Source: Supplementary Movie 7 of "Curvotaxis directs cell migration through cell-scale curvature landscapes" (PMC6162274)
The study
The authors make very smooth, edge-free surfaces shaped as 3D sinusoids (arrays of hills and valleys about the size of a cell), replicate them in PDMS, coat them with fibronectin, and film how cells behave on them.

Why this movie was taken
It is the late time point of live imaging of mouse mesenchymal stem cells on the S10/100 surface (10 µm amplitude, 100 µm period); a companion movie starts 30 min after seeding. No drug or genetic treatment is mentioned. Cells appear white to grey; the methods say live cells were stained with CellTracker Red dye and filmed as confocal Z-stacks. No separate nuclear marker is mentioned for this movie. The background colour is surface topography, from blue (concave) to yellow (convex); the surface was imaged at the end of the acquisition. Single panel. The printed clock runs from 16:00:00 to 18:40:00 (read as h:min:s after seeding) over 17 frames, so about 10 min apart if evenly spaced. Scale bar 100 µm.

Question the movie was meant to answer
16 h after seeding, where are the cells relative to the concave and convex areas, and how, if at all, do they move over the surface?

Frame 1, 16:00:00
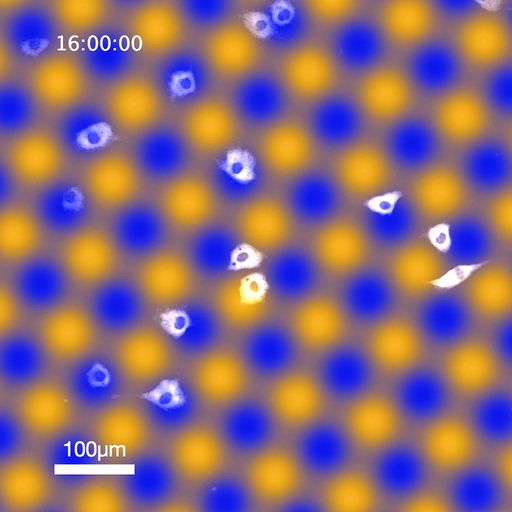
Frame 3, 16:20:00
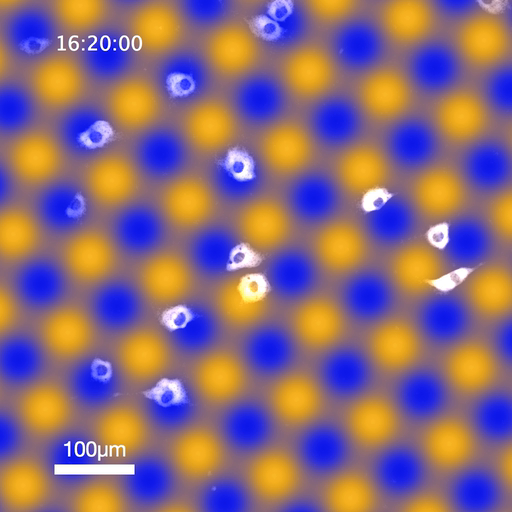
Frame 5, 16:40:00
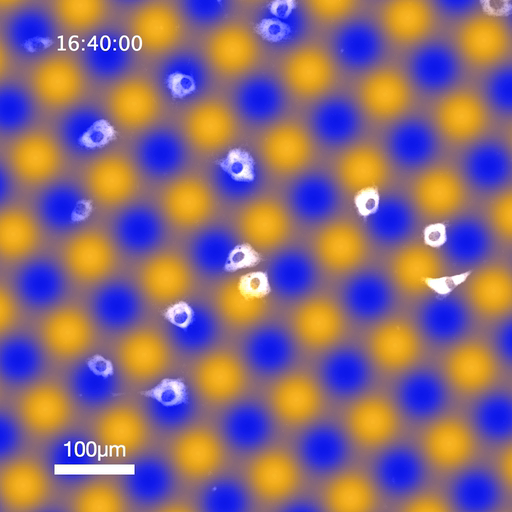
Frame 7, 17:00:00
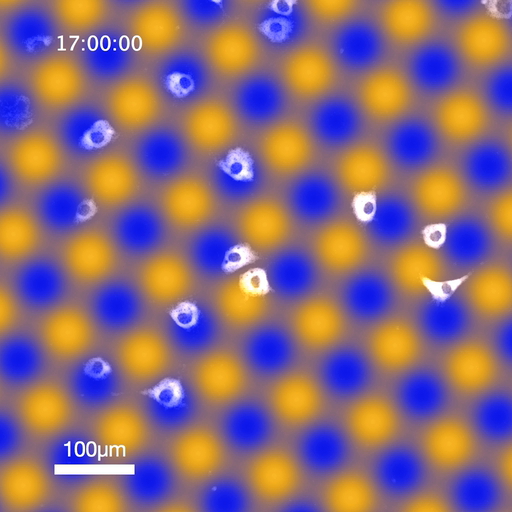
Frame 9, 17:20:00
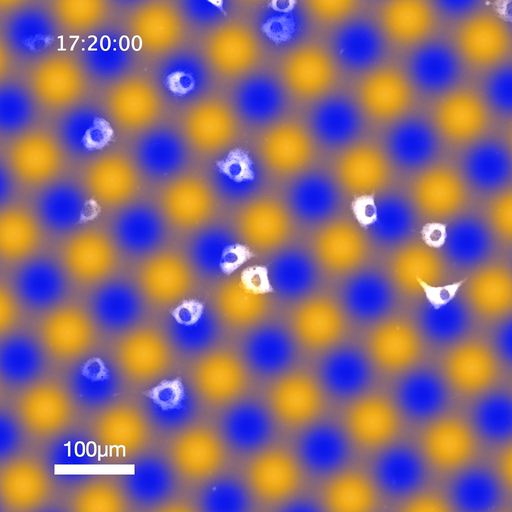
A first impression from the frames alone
Cells crawl around the pit wall, not only up or down it. Seen: the nucleus of the cell below the pair starts on one side of its pit, passes over the upper wall and ends on the opposite side. It travels roughly 30 µm or more, but its distance from the pit centre changes little (very roughly 15-20 µm throughout). The bright rim cell's nucleus sweeps about a quarter turn around its pit, in the opposite rotational sense, with almost no net radial change. The left dim cell also makes an early sideways step around its pit. The notes score movement mainly as inward or outward, so they count this as no progress or weak bias. Inference: a ring of similar slope may be a low-cost path, or the nucleus may have a preferred off-centre radius set by cell size relative to pit size. The pit would then act as a circular track rather than a point attractor. Opposite senses argue against stage drift or a common flow.

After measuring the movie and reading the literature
Two stem cells arc around their pits
On a surface of cell-sized hills and pits, 2 of 12 tracked stem cells curved around a pit in opposite directions, but the cells as a group did not travel around pits detectably more than towards or away from them, and the source paper already plots similar curved paths.

Mouse mesenchymal stem cells on 100 µm hills and valleys drift towards valleys, which the source calls curvotaxis. The first reader saw cells go around a pit rather than into it and proposed the pit acts as a circular track.

First, what could not be tested: there is no flat control and no matching movie with another period, and I did not fit a truly radially confined random walk. The cause of any arc is therefore untested.

Two of 12 tracked cells do arc. With the pit lattice fitted to 1 px and nuclei followed, the cell below the pair sweeps 127 degrees clockwise in 160 min and the rim cell 79 degrees counter-clockwise. The left dim cell steps sideways early, then leaves. Fixed specks move by under a pixel and a 3 px registration error does not remove the sweeps. Constant radius is not confirmed: the first cell goes from 21 to 11 µm, the second out to 33 and back to 16 µm.

The track reading is not supported. Across 12 cells the summed azimuthal and radial displacements are similar at all lags, with wide intervals. Randomly rotating tracks gives statistically similar arcs and radial changes (p=0.19, 0.67), while simulated ring-bound cells are detected at once. Pooled nuclear density is about even out to 20 µm, with no ring.

Against this, two large sweeps exceed the 0.4 expected (p about 0.05), and in persistent-walk simulations nearest the measured persistence P is 0.04-0.05; that criterion was chosen after seeing the cells. Median per-cell ratios are above 1 (7 to 9 of 12 cells), and in the early movie 0 of 10 cells qualify over equal time but 2 of 10 over its full length. A modest contour bias remains possible.

I favour persistent crawling in a shallow basin, perhaps with hill avoidance. In both arcing cells the nucleus lies nearer the pit centre than the body in 16 or 17 of 17 frames, as the paper reports, though one other cell shows this in only 8.

The source paper already plots such paths: Fig. 3q shows two cells on this surface curving around a pit, nucleus inside, and Fig. 3k shows late nuclei often staying off-centre. It does not mention circling or measure angle. Related papers find directional persistence on grooves and cylinders.

Seen: two arcs of opposite sense in 12 cells. Measured: no detectable population bias. Inferred: persistence and hill avoidance as cause.

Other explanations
1. Circular track or low-cost contour path: about 12%. For: A and B bend around the pit; marginal excess of sweeps (p about 0.05, post hoc); per-cell medians above 1; Movie 6 long-lag ratio 1.8 (interval 0.66-5.1). Against: population rotation null not beaten in either movie or pooled; no ring in the density; neither radius is constant.
2. Hill avoidance turning a climbing cell sideways: about 30% as a contribution to B, overlapping the main explanation. For: B goes out to 33 µm, turns and returns to 16 µm; the paper describes cells avoiding bumps by changing trajectory. Not tested by me.
3. Contact with the neighbouring pair steering A: minor; A lies below the pair; contact was not measured.
4. Stage drift or bad overlay: under 3%. Specks stable, opposite senses, sweeps survive 3 px shifts.
5. Tracking a cytoplasmic gap rather than the nucleus: excluded for A and B in the frame-by-frame views; my first tracker did slip on both.

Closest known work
Nearest: PMC6162274 (source, opened), Fig. 3q: same kind of path around a pit on the same surface; differs in giving no angular measure. What is left as new is only my angular statistic, which is null.
PMC12137650 (opened passages): T cells on sinusoidal grooves, persistence along the valley axis in an anisotropic persistent random walk; grooves, not closed pits.
PMC9355510 (opened passages): keratocytes in concave half-cylinders favour the long axis over the circumference; different geometry.
PMC9984480 (opened passages): preosteoblast patterning on complex curvature; circumferential stress fibres at sheet holes; no single-cell orbiting in the passages read.
PMC5511597 (not opened, abstract opening in search only): tensegrity model on concave and convex hemispheres.

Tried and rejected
Cosine/tanh surface fit (rms 77 grey levels) replaced by pit centroids. First nucleus tracker slipped on A, B, J and L, replaced by a dark-disc filter with path optimisation. In Movie 6 tracks e, f, k and the end of g failed (wrong cell, duplicate or lost; a check, checked every third frame); the lag-16 ratio of 3.25 (interval 1.16-7.8) from that set would favour circling but includes the failed tracks and was discarded; clean tracks give 1.82 (0.66-5.1). Per-cell rotation p near 0 for A and B was not used: they were selected for sweeping. The nucleus-inward check is not uniform: closer to the pit than the body in 16/17 (A), 17/17 (B, C, J), 13/17 (F, K), 12/17 (G) and only 8/17 frames (H).

